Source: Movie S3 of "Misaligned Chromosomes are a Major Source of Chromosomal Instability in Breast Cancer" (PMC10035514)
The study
The authors survey errors in mitosis that can cause chromosomal instability in breast cancer, using patient tumours, patient-derived organoids and breast cancer cell lines, and use time-lapse imaging of cell lines to follow how chromosomes behave during division.

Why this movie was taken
It is one of four example movies of single dividing cells. The cells are T47D, a human estrogen receptor-positive breast cancer line, with endogenously tagged histone H2B-mScarlet (DNA/chromosomes) and EGFP-alpha-tubulin (microtubules). No drug treatment is mentioned for this example. Three panels show the same field: judging by the colours, left is H2B in grey, middle is tubulin in grey, and right is the merge with H2B red and tubulin green. Live imaging was at 40x, with frames every 2 or 5 min; which applies here is not stated. No clock or scale bar is visible in the frames supplied; many frames in the file are repeats.

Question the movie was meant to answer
How do the chromosomes and microtubules of this cell behave as it divides, and is all the DNA distributed normally between the daughter cells?

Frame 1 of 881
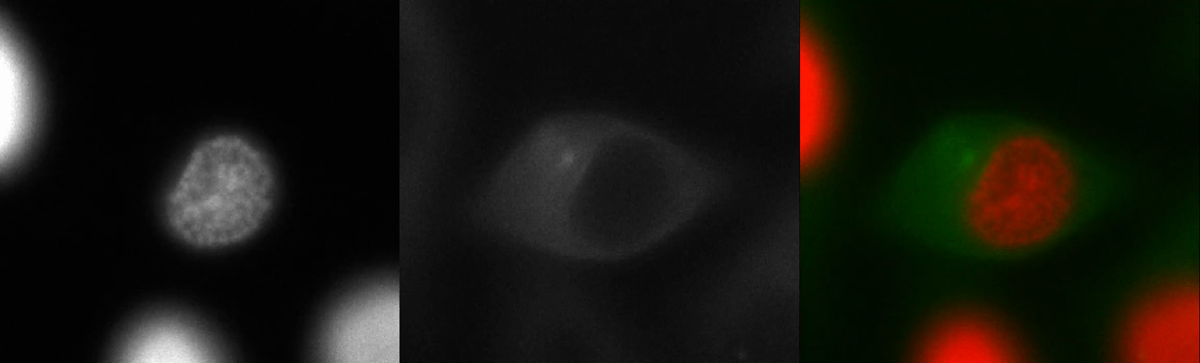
This T47D breast cancer cell is still in interphase, or at most on the threshold of prophase, with its genome enclosed in one intact nucleus. H2B-mScarlet marks chromatin that is granular and mottled but not resolved into separate chromosomes. EGFP-tubulin fills the cytoplasm yet is shut out of the nucleus, so the nuclear envelope is still a working barrier. The cell is still spread and tapered, without the rounding that accompanies mitosis. Beside the nucleus, a small tubulin focus is probably the centrosome; I cannot tell whether it has already duplicated, and this frame alone cannot place the cell in G2.

In a normal division, chromosomes condense, the envelope breaks down, and two centrosomes organise a bipolar spindle. Microtubules capture sister kinetochores from opposite poles, and the spindle checkpoint delays anaphase until kinetochores are attached. Cohesin is then cleaved, sisters separate, and the cell cleaves between two equal DNA masses.

The movie tests whether that holds here. A chromosome attached wrongly, left at a pole, lagging or bridging in anaphase could be missegregated or form a micronucleus, a route to chromosomal instability. For now the cell shows one main nucleus and no obvious separate H2B-positive body, which gives a clean baseline.

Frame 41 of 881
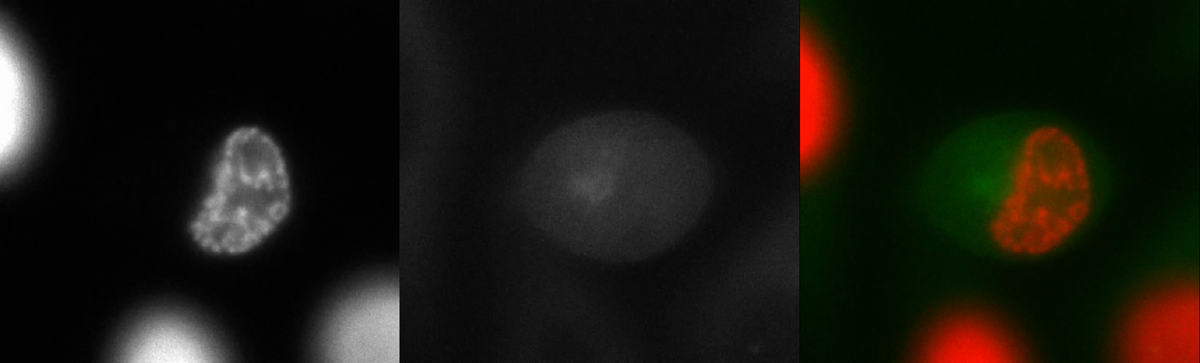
The cell has committed to mitosis and has just passed through prophase into nuclear envelope breakdown. Chromatin condensed first: H2B-mScarlet resolved into coarse clumps with clear gaps, while the nucleus still excluded tubulin. The tubulin focus also brightened and came to lie against the flattened face of the nucleus, as expected if the centrosome was maturing, with dynein perhaps tethering it to the envelope.

By now EGFP-tubulin has entered the former nuclear space, so the barrier has failed, presumably through CDK1-driven disassembly of pores and lamina. The chromosomes are thick threads, many still lining the old nuclear boundary around chromatin-poor interior spaces. That mass is indented facing a broader, irregular microtubule array, which may be pushing or beginning to capture chromosomes. The tapered cell has rounded into an oval, probably through loosened adhesion and cortical tension.

This is early prometaphase. I cannot resolve two separated poles, so spindle bipolarity remains open. The frame repeats suggest only about two real imaging steps, roughly 4 or 10 min.

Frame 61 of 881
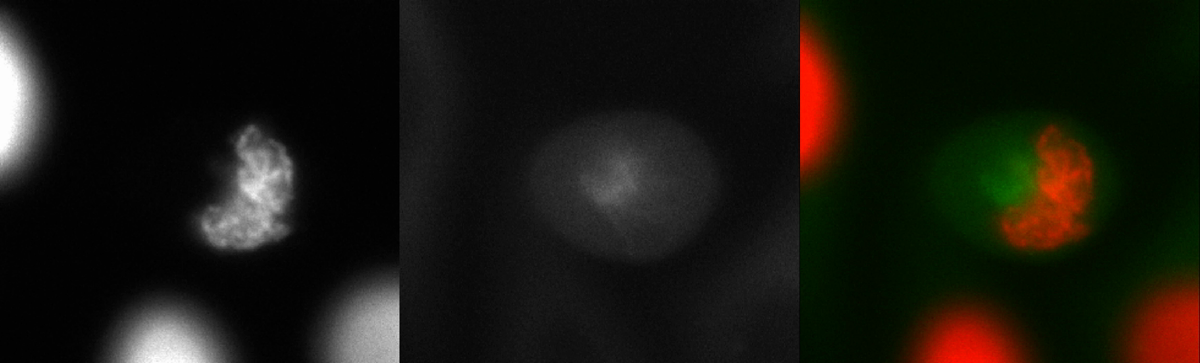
The cell has moved from envelope breakdown into full prometaphase, and its microtubules are now reorganising the chromosomes. H2B-mScarlet no longer outlines the old nuclear shell. The chromatin-poor interior spaces, probably former nucleolar regions, have closed, and the chromosomes have packed into a ragged crescent of tangled threads. This supports the earlier reading that the envelope had failed.

The EGFP-tubulin array has grown brighter and broader and shifted toward the cell centre, into the hollow of the crescent. Microtubule nucleation has probably risen, with fibres probing and capturing kinetochores; dynein drawing chromosomes toward the array and polar ejection forces pushing their arms outward could together produce this curve.

The array still looks one-sided. Centrosomes that have barely separated would explain this, but so would a bipolar spindle seen obliquely, so bipolarity remains unproven. Such asymmetry can favour faulty attachments, though it is often transient and correctable. The change apparently spans one imaging step, 2 or 5 min.

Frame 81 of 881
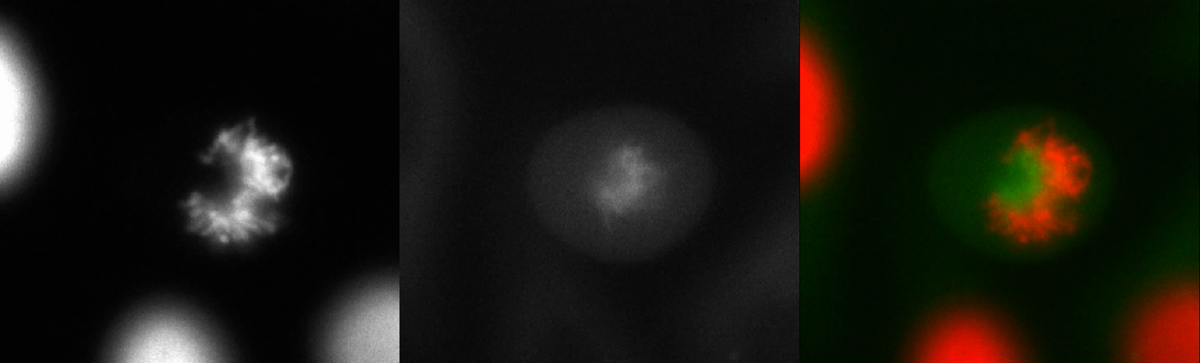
The cell is still in prometaphase, and its chromosomes are being arranged around the forming spindle rather than lined up on a plate. The H2B-mScarlet crescent has opened into an incomplete ring, with separate arms now projecting outward from its edge. Tubulin has gathered into a more compact, elongated array that has moved deeper into the hollow and overlaps the inner chromosomes.

In other human cells, a prometaphase ring like this forms when kinetochores make early side-on contacts with spindle microtubules while chromokinesins push the arms outward. That probably explains the outward-splayed arms here, and it would expose kinetochores to microtubules from both poles.

The array now looks less one-sided, which weakens the worry about unseparated centrosomes, but I still cannot resolve two poles. The gap in the ring and the small hole in one chromatin lobe could be uneven capture or chromosomes out of focus. Neither is yet evidence of missegregation.

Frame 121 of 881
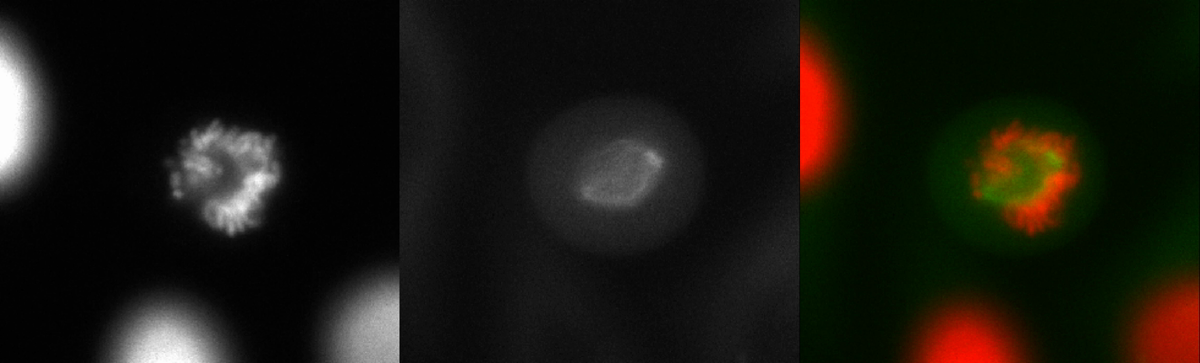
The cell has now built what looks like a bipolar spindle, which answers the question left open earlier. EGFP-tubulin first filled out into a broad, elongated body as the chromosome ring nearly closed around it. It then became a lens-shaped spindle with two opposed, brighter ends and fibres bowing between them. Centrosome separation, probably driven by the motor Eg5, would explain this, so the earlier one-sided array was most likely a transient stage or an oblique view.

The cell remains in prometaphase, because its chromosomes surround the spindle instead of forming a plate across its middle. H2B-mScarlet now also lies inside the ring, perhaps as chromosomes begin moving inward, though spindle tilt could give the same picture. The ring has reopened near one pole, where a few small chromatin bodies sit apart from the main mass. These may be chromosomes not yet congressed, or arms of chromosomes partly out of focus. They are worth following, but are not yet missegregated. This took about two imaging steps.

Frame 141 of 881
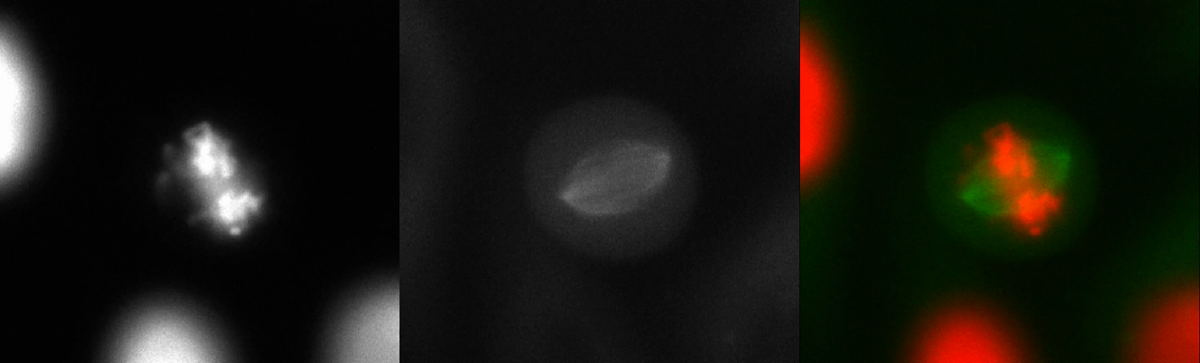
The cell is now congressing its chromosomes: most H2B-mScarlet has left the ring and condensed into a rough band across the middle of the spindle, at right angles to its axis. The EGFP-tubulin spindle is longer, with two sharply focused poles, which confirms bipolarity. Spindle tilting into the focal plane could account for some of the lengthening and for the ring now appearing edge-on.

Kinetochores have probably converted side-on contacts to end-on attachments, with CENP-E and polar ejection forces helping move chromosomes to the equator. The band is two bright lobes joined by dimmer chromatin, as expected if chromosomes still encircle a microtubule-filled core.

Alignment is incomplete. Faint, blurred chromatin remains off the band near the pole where the small bodies sat earlier, and may be the same uncongressed chromosomes, now out of focus. A small body also sits at one end of the plate. Unattached kinetochores there should keep the checkpoint active, so this is late prometaphase, after apparently one imaging step.

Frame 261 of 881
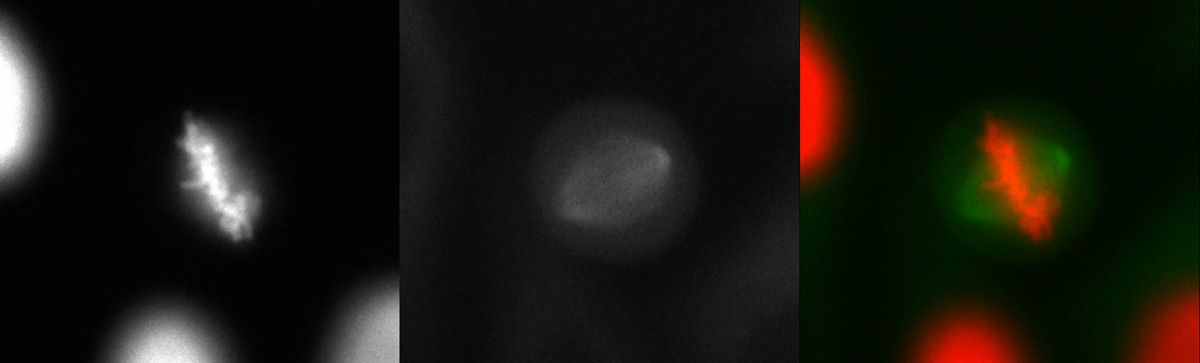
The cell has completed most of its congression and is now holding a metaphase plate. The two H2B-mScarlet lobes joined first, within about two or three imaging steps, and the faint chromatin off the band disappeared. Those chromosomes probably joined the plate, so the small bodies were most likely late congressers, although one lying out of focus could be missed.

Since then the plate has stayed narrow and single, with no sister separation, so cohesin still holds. The checkpoint may be awaiting the last attachments, or may be satisfied with APC/C just starting to act. A thin projection toward one pole and a small bulge at one end of the plate are probably chromosome arms or kinetochore oscillations; I cannot exclude a poorly aligned chromosome.

The EGFP-tubulin spindle rocked one way and then back, carrying the plate with it. Cortical dynein pulling on astral microtubules probably drives this. The poles now look less sharp, perhaps because the spindle has tilted.

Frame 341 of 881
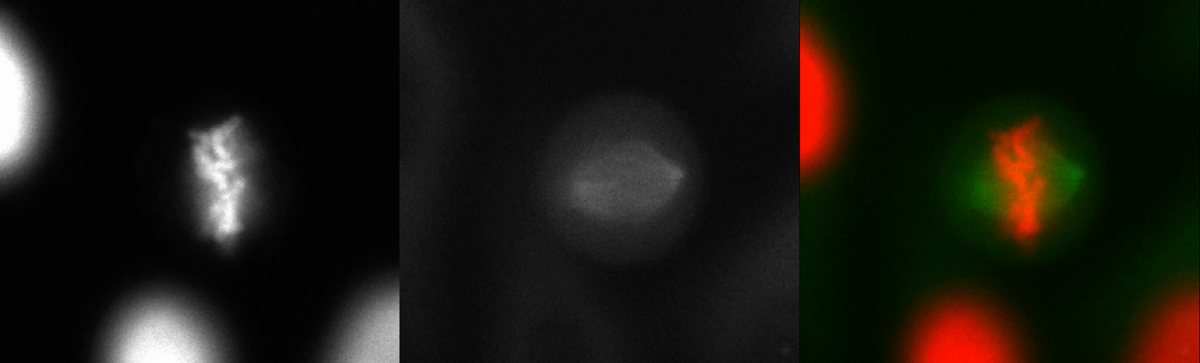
The cell is still in metaphase, with the spindle turning inside the rounded cell and the sister chromatids still not visibly separated. Over apparently four imaging steps (8 or 20 min), the spindle axis and plate rotated together, so the chromosomes remain mechanically coupled to the spindle. Cortical dynein pulling on astral microtubules again probably explains this. One pole stays sharp while the other blurs, which suggests the spindle is also tilted in depth.

The thin chromatin projection noted earlier folded back into the plate, which favours a chromosome arm or an oscillating chromosome over a stably misaligned one. Another then extended from one end of the plate and is no longer distinct.

The H2B-mScarlet plate broadened, then partly narrowed, and now looks looser, forked at one end. Tilt or uneven kinetochore oscillations could cause this. Without two parting chromatin masses, it is not evidence of anaphase. Whether the checkpoint is still active or already satisfied remains unresolved.

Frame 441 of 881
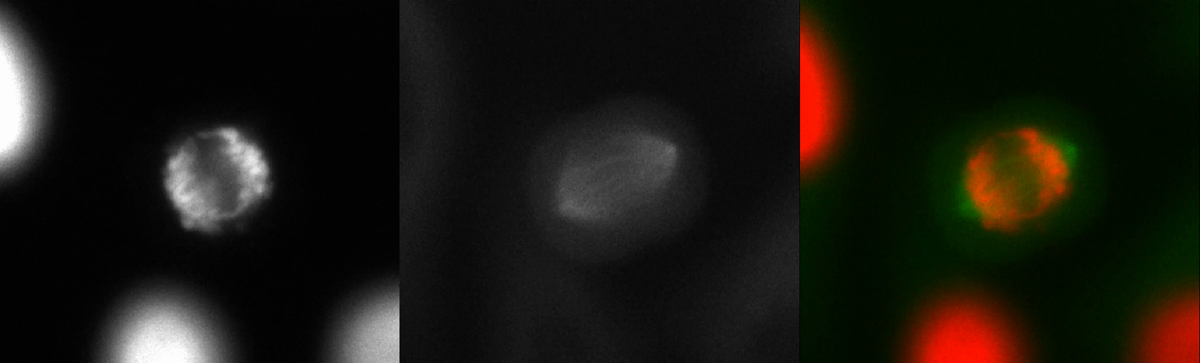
The cell has entered anaphase: its sister chromatids have come apart and are moving toward opposite poles. The plate first tightened and turned with the spindle, then broadened along the spindle axis into a mass of separate threads. One imaging step later, H2B-mScarlet forms two opposed crescents facing the poles. The checkpoint must therefore have been satisfied or overridden, presumably letting APC/C activate separase to cleave cohesin.

The EGFP-tubulin poles have moved only slightly farther apart, so shortening kinetochore fibres (anaphase A) probably account for much of the separation so far. The cell is also beginning to elongate along the spindle.

Segregation is not yet clean. Thin chromatin strands join the crescents along both flanks of the spindle, with faint chromatin between them. They may be long arms trailing at the edge of the plate, which usually resolve, or true bridges from entangled or fused chromatids. If the strands persist as the masses part, bridges become more likely.

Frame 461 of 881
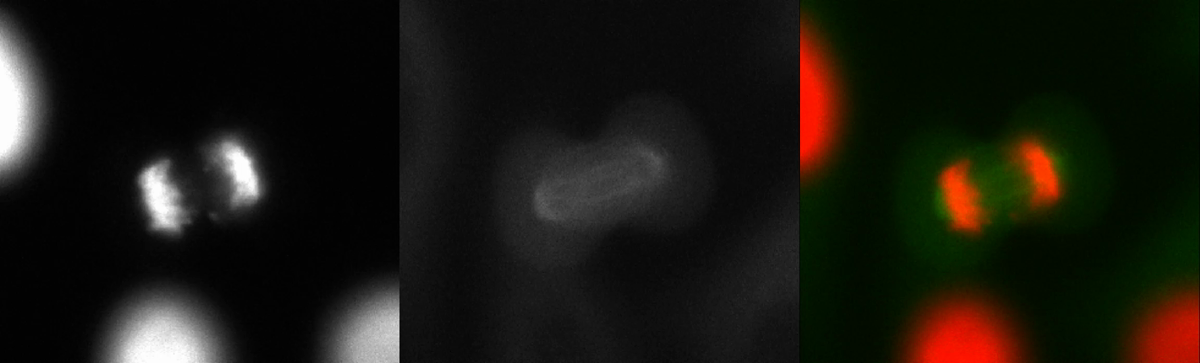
The cell is in late anaphase and has begun cytokinesis, apparently within one imaging step. H2B-mScarlet has compacted into two similar-sized bars close to the poles, while the EGFP-tubulin poles are hardly farther apart than before. Chromosome-to-pole movement (anaphase A) therefore still accounts for most of the separation, unless tilt hides spindle elongation. The spindle has narrowed into parallel fibres between the masses, probably antiparallel microtubules being bundled by PRC1. The cell has lengthened and pinched in from both sides between the chromosomes, as expected if midzone centralspindlin and Ect2 have activated RhoA and an actomyosin ring.

The flank strands no longer span the gap, which favours trailing arms over persistent bridges. Segregation still does not look fully clean: a small, dim H2B-positive body lies in the midzone along one flank, nearer one mass, with a chromatin protrusion from the other mass pointing toward it. It could be a lagging chromosome or chromatid, a fragment, or the visible tip of an arm or thin bridge. Whether it rejoins a mass before envelopes reform will decide whether it becomes a micronucleus.

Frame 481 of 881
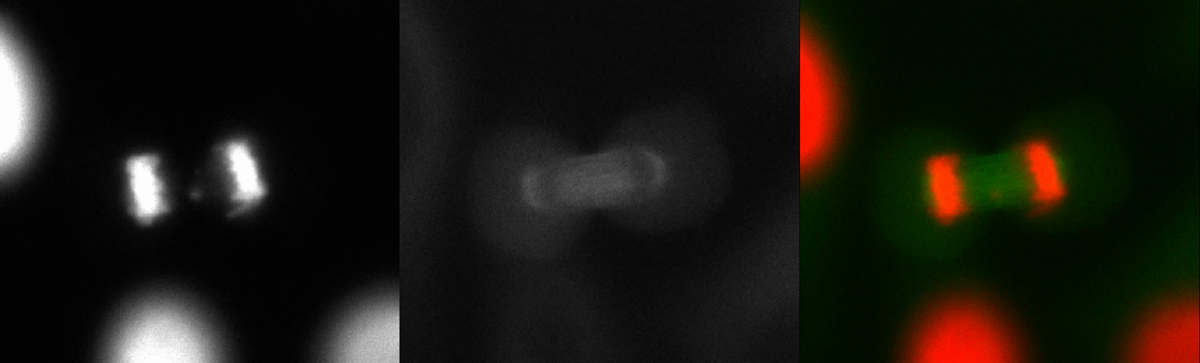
The cell is now adding spindle elongation (anaphase B) as the furrow deepens. Its EGFP-tubulin poles have moved modestly apart and the H2B-mScarlet masses have separated further, so chromosome-to-pole movement no longer accounts for all of the separation. Tubulin has become denser between the masses, as expected if PRC1 bundles antiparallel microtubules and KIF4A and KIF20A help organise them, while motor sliding or cortical pulling drives the poles apart. The chromosomes have packed into smoother, similar-sized bars, probably by anaphase compaction.

Stray DNA has not followed either mass. A round H2B-positive body, with roughly 0.8% of one mass's signal, lies about midway between them within the central spindle, and a second, much dimmer speck lies beside it across the spindle. This favours a lagging chromatid or an acentric fragment. Which earlier structure it came from is uncertain: the flank body may have moved inward, or the tip of the opposite protrusion may have come free while the flank body became the short arm now trailing from its nearer mass. A wedge of faint chromatin between the midzone body and that mass means a thin bridge or more DNA out of focus remains possible. Little time probably remains for reincorporation.

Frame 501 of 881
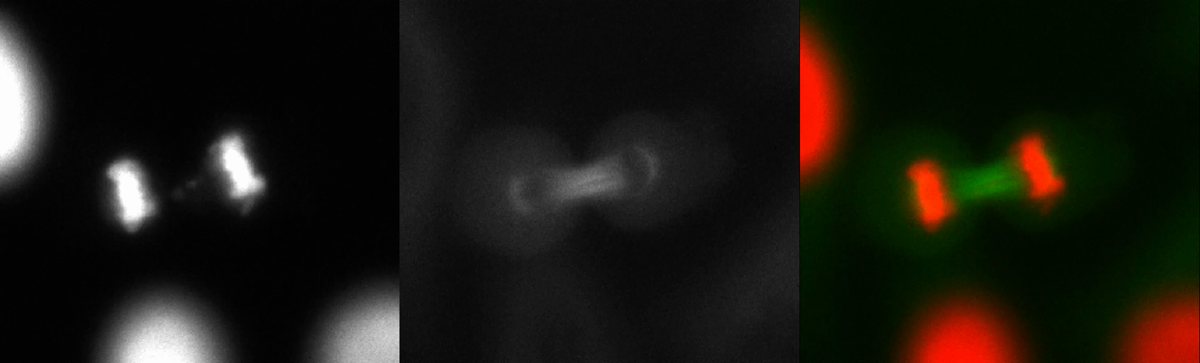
The cell is moving from late anaphase toward telophase, with its furrow squeezing the central spindle into a narrow bundle. EGFP-tubulin between the masses is now thinner and brighter, probably because the contracting actomyosin ring packs PRC1-linked microtubules together. The poles and H2B-mScarlet masses have also moved a little farther apart, so anaphase B continues. The two masses remain similar in size.

The stray DNA has still not rejoined either mass. In place of one bright body and a dim speck, two foci of nearly equal signal now lie in line along the compressed spindle, one sharp and one blurred, so they sit at different depths. Each carries a little under half of the earlier body's signal. That fits the body dividing in two, as late-separating sister chromatids or paired acentric fragments would; the earlier speck coming into focus as one of the pair is the alternative. Faint chromatin still spreads from the foci toward one mass, so a thin bridge being stretched is possible, but I see no continuous strand. DNA at the furrow could be caught in the intercellular bridge or left as a micronucleus. The short arm on one mass's flank remains attached.

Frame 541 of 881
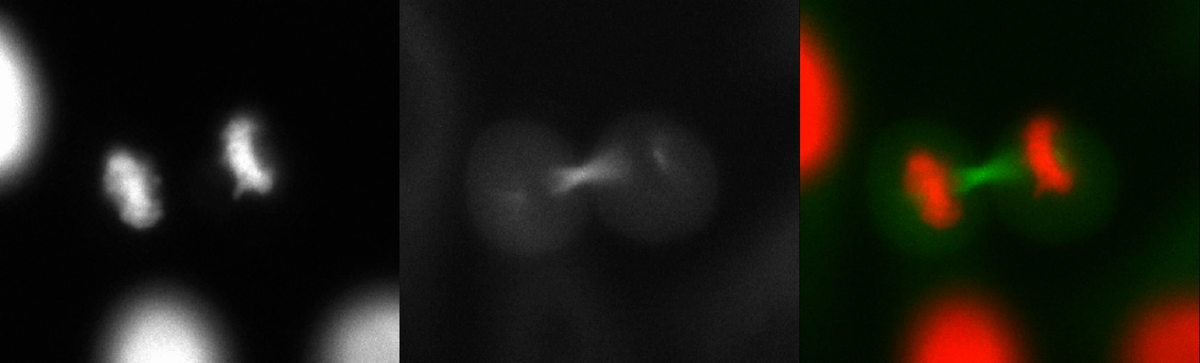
The cell is in telophase, and cytokinesis is closing into an intercellular bridge. Over about two imaging steps, the central spindle pinched into an hourglass of EGFP-tubulin, brightest at its waist, between two rounded daughters. This is probably the midbody starting to form, but it does not show that abscission has occurred. Polar microtubule signal has shrunk to small foci, consistent with kinetochore fibres disassembling. The H2B-mScarlet masses are broader, dimmer and more textured, so chromatin is probably beginning to decondense as CDK1 substrates are dephosphorylated.

The stray DNA first divided its path: the two foci, still about equal in signal, more than doubled their spacing and moved one toward each daughter mass. Neither is now distinct. This favours late-separating sister chromatids, paired acentric fragments or the retracting ends of a broken thin bridge over a persistent bridge. A small bump on one mass, near its focus's last position, suggests reincorporation there. On the other mass's sister-facing side, where its focus was heading, a broad and very dim H2B haze remains. It could be that DNA left unincorporated and out of focus, or diffuse cytoplasmic H2B, so a micronucleus in this daughter is a real possibility.

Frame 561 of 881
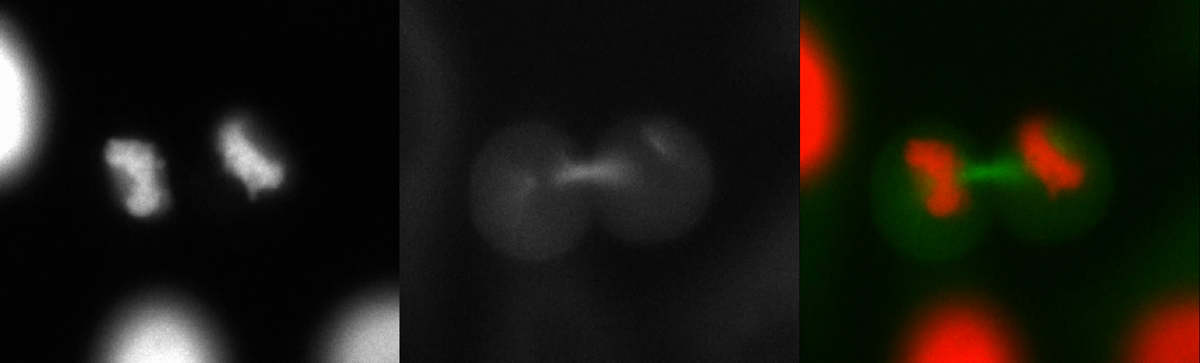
The daughters are progressing through telophase, their chromatin loosening into early nuclei while a microtubule bridge still joins them. Over apparently one imaging step, both H2B-mScarlet masses became dimmer, smoother and thicker. This supports continued decondensation, although focus may contribute. One mass has also bent, with its hollow beside the polar tubulin focus; the chromatin may be folding around the centrosome and residual spindle microtubules as the envelope reforms, but no envelope marker is present to show this.

The EGFP-tubulin hourglass has become a narrower, dimmer bundle that has swung slightly, probably because the daughters turned as the bridge matured. It remains continuous, so abscission has not visibly occurred.

No sharp stray focus has reappeared between the masses. The small midzone-facing bump on the bent mass persists, which modestly favours reincorporation of that focus. The other mass keeps its short spike, still attached, and the broad dim H2B haze persists on its sister-facing side, off the line of the microtubule bridge. Its persistence fits DNA lying out of focus, though cytoplasmic H2B is not excluded, so the second focus cannot be counted as reincorporated.

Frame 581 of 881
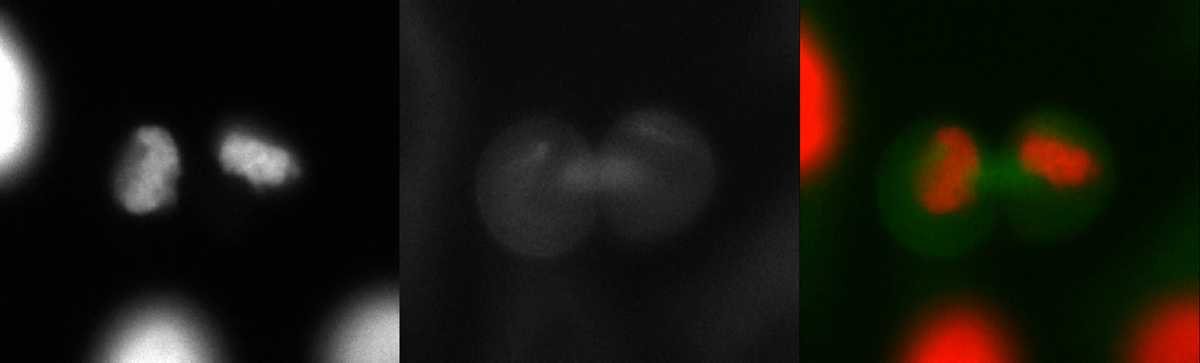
The daughter nuclei are taking shape as their chromatin keeps decondensing, and the microtubule bridge between them is changing. Within apparently one imaging step, the bent H2B-mScarlet mass swelled into a dimmer, rounder, kidney-shaped nucleus, still hollowed beside a streak of polar tubulin. The other mass turned and became shorter and thicker. Chromatin loosening and nuclear import through a resealing envelope probably drive the swelling, while turning of the masses could explain part of the shape change.

The midzone-facing bump is no longer distinct, which strengthens the case that this DNA merged into the main nucleus, though rotation could hide it. The other mass's spike has faded to a blunt blur, and a faint protrusion shows at its outer end. The dim H2B haze still lies on the sister-facing side of this second mass, while the first daughter shows none. It is too diffuse to call a micronucleus, but it keeps that outcome open for the second daughter.

EGFP-tubulin in the bridge is dimmer and more diffuse, from microtubule loss or the bridge leaving focus, so this is not evidence of abscission.

